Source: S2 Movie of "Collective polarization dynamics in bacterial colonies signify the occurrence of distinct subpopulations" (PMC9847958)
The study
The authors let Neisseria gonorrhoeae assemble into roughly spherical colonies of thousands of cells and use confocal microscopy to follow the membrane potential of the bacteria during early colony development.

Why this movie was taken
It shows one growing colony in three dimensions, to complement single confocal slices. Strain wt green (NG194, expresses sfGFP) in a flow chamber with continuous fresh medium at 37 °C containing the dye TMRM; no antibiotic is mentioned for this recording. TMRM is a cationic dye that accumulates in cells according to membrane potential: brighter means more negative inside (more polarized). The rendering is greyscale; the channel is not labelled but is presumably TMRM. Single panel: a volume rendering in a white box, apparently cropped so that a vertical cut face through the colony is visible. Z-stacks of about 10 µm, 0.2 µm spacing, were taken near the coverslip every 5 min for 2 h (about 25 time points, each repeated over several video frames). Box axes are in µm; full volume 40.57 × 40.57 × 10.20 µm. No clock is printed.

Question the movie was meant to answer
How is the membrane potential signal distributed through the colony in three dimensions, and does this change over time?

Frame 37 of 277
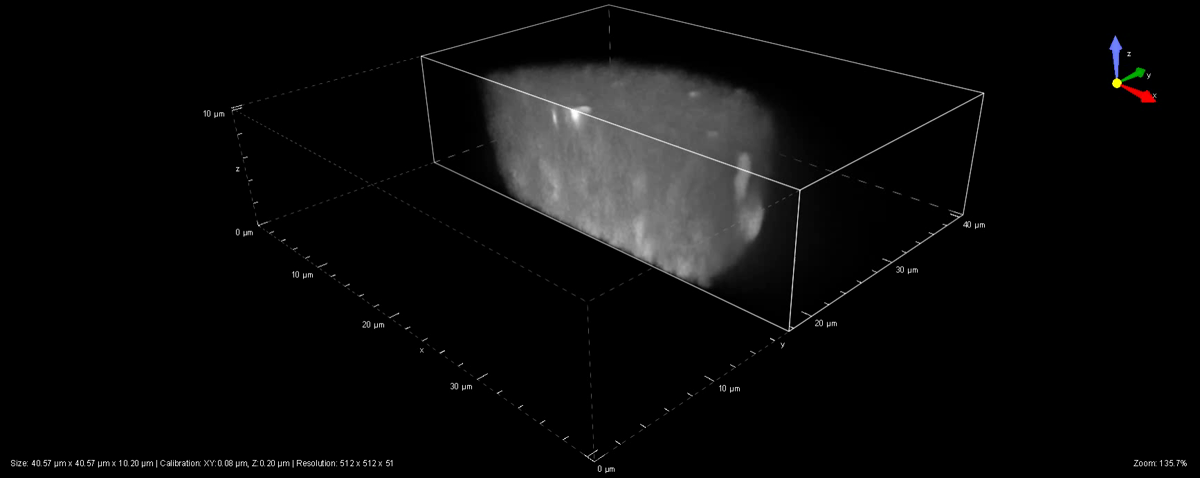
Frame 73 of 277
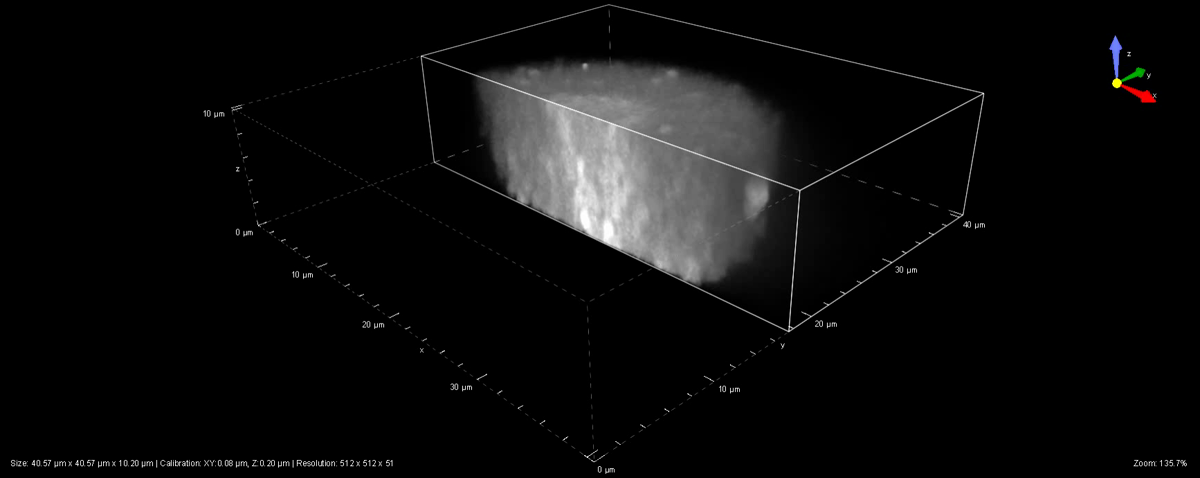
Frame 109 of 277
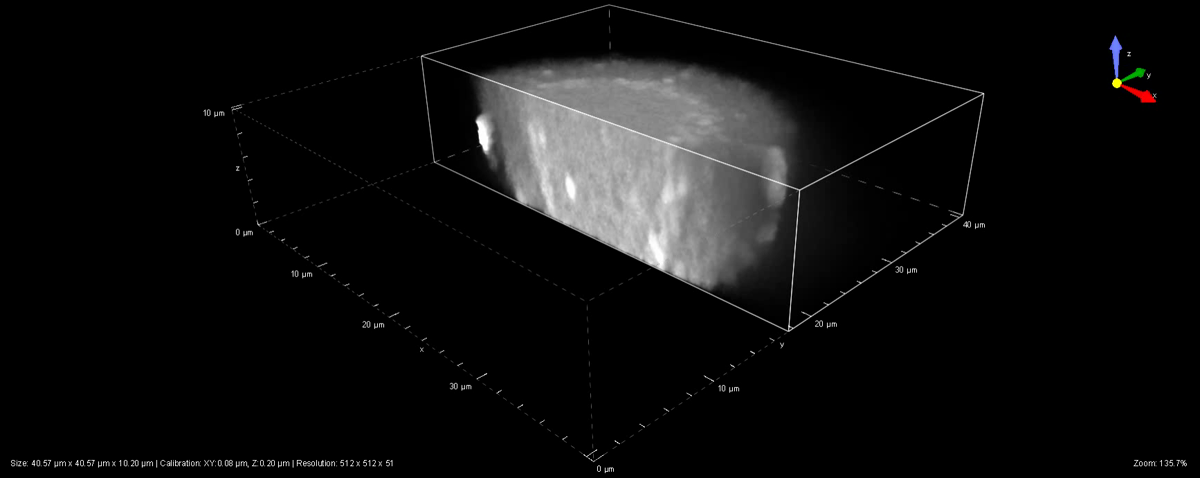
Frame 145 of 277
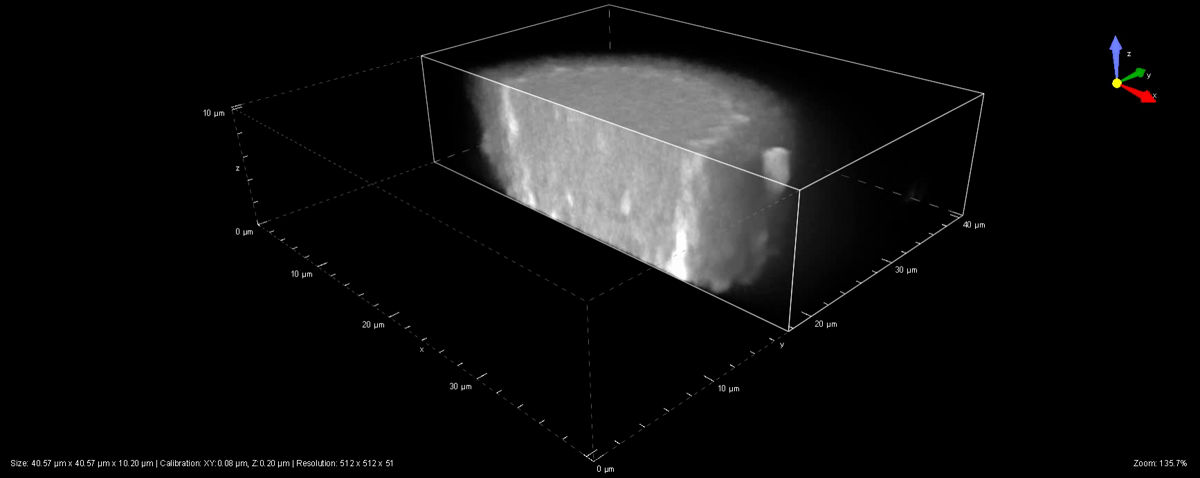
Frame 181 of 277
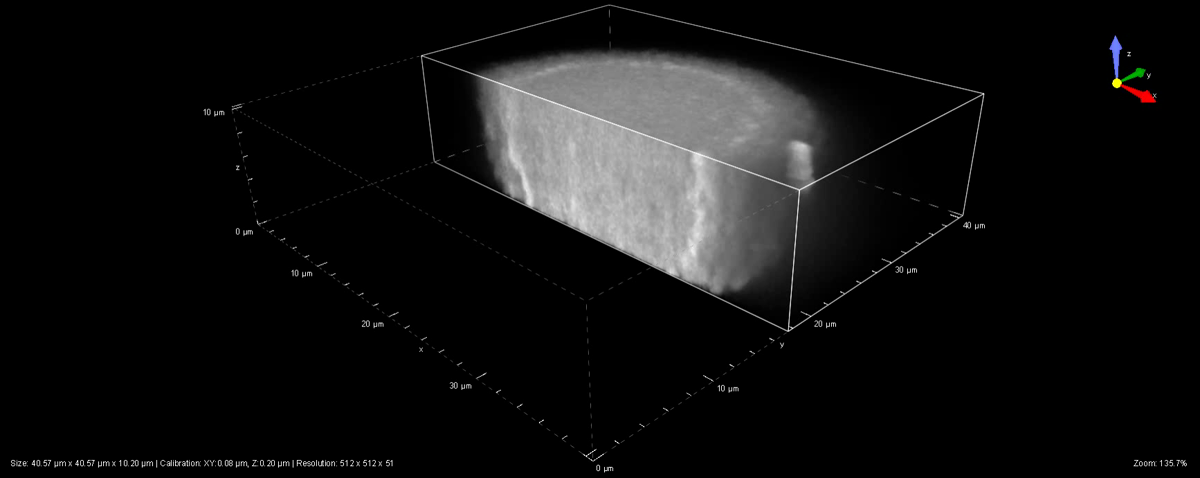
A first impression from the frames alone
Neighbouring central cells hyperpolarize together and the state travels outward as a thin shell. Seen: at frame 64 TMRM is nearly even; at frame 73 a central patch several µm wide is clearly brighter. In later stacks two bands move apart, joined by an arc on the upper face. Known: TMRM accumulation rises as cells become more negative inside. Inference: a depth-dependent trigger (oxygen, a metabolite or an extracellular ion) switches cells from the centre outward. The colony outline widens far less than the shell, so recruitment of successive cells fits better than transport of bright cells. Light dose and dye unquenching are not excluded.

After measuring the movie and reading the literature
Outward-moving bright shell is the paper's main result
In this one gonococcal colony, and in 4 of 7 tracked positions in a second movie, a bright voltage-dye signal starts at the centre and spreads outward as a ring; it is real, but it is exactly what the paper announces and attributes to oxygen running out in the centre.

What could not be tested comes first: these movies have one voltage dye, no oxygen change, no low-light control and no trackable single cells in S2. Cause and mechanism therefore rest on the paper; the pattern itself is seen.

In the single S2 colony (1 of 1), the cut-face core holds at 120-126 grey levels for six stacks, then reaches 192 at frame 73. Two bands separate from a half-distance of 1.9 um to 8.9 um by frame 145 and 11.9 um by the end, while the outline widens only from 25.6 to 28.5 um. The arc on the upper face is the same front. One stack is shown twice, after the window in question.

In S3, 4 of 7 tracked positions develop a sustained ring, at 35, 70, 85 and 135 min for initial radii of 17.9, 12.1, 11.4 and 6.3 um. The remaining 3, all small, do not. S1, short and small, has none. Size order under shared exposure argues against exposure count alone. Two measurements temper this. The radius at onset falls from 19.1 to 9.8 um, so no single critical radius holds, and a time, bulk-supply or exposure component remains possible. The detector also flagged a brief, unsustained signal in a small colony; with it, rank correlation is -0.7 (p = 0.19, n = 5).

The reader's inference, outward recruitment by a depth-dependent trigger, is supported chiefly by the paper. It reports the travelling shell in its abstract, cites this movie and plots the shell in Fig 2. Larger colonies and denser cultures switch earlier. Nitrite prevents the switch and an oxygen scavenger gives a late-stage-like pattern. Cell flow is excluded by speed, and a weak-retraction strain still forms a shell. Shell radius tracks loss of growth. Valinomycin flattens the pattern, though DMSO alone also causes a passing dip. How low oxygen makes the voltage more negative remains inferred.

The nearest other paper opened describes light-triggered E. coli waves that go out and return. Nothing is left as new.

One result runs against a simple thin-shell reading of S2. The core stays near 180, against 123 before onset, even low in the volume, although the paper says cells depolarize after passage. S3 cores dim, but were dimming before the ring. Outer zones in S2 also rose 9-30% at onset. The rendering carries no intensity calibration, so I infer a display effect and would need the raw stacks. Verdict: real, correctly read, already the paper's headline.

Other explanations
(1) Transport of permanently bright cells: about 0.03. Front moved 2.8 um in 5 min while the outline hardly changed; the paper gives growth flow 4-5 times slower and a shell in pilT_WB2, which retracts pili weakly. Not tracked cell by cell. (2) Light dose as sole cause: about 0.05. Against: 35-135 min spread in one field, nitrite block. For: smaller onset radius at later time, and light triggers waves in E. coli. Size-dependent light sensitivity is not excluded. (3) Dye unquenching or other TMRM effect: about 0.04. Valinomycin flattens the pattern, but DMSO alone also caused a transient dip, and no second voltage dye was found. (4) Extracellular-ion relay: about 0.07. K+ reporter rises behind the front, though a reviewer noted possible pH sensitivity; slowing and stopping fit a gradient better. (5) Global rescaling or focus change: about 0.01 for the ring; it may contribute to grey levels, since outer zones rose 9-30% against 47-56% in the core.

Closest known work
PMC9847958 (source, opened): same event, same movie, same name and proposed trigger; nothing left as new. Nearest other paper opened: PMC11928028 (passages), blue-light-triggered ThT waves in E. coli biofilms moving centre outward then back; differs in light trigger, returning wave, ion-channel dependence, species and dye; it cites the Neisseria wave. PMC12694845 (search abstract only): model of potassium-driven depolarizing oscillations in B. subtilis. PMC3691265 (search abstract only): oxygen, proton motive force and pilus speed in gonococci; no spatial wave.

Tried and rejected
Exposure count as sole cause: not favoured (staggered onset), not fully excluded. Single critical radius: contradicted in S3. Uniform rescaling: does not explain unequal core and outer change. Growth transport: too slow. Rear shell seen through the core: core was also bright at low z, where fitted rays (about 24 degrees down) soon leave the volume; not decisive, as rendering mode is unknown. First S3 segmentation failed through a wrong scale bar. In a check one track jumped between colonies; a check splits it (4.0 um until 45 min, 6.9 um from 50 min).

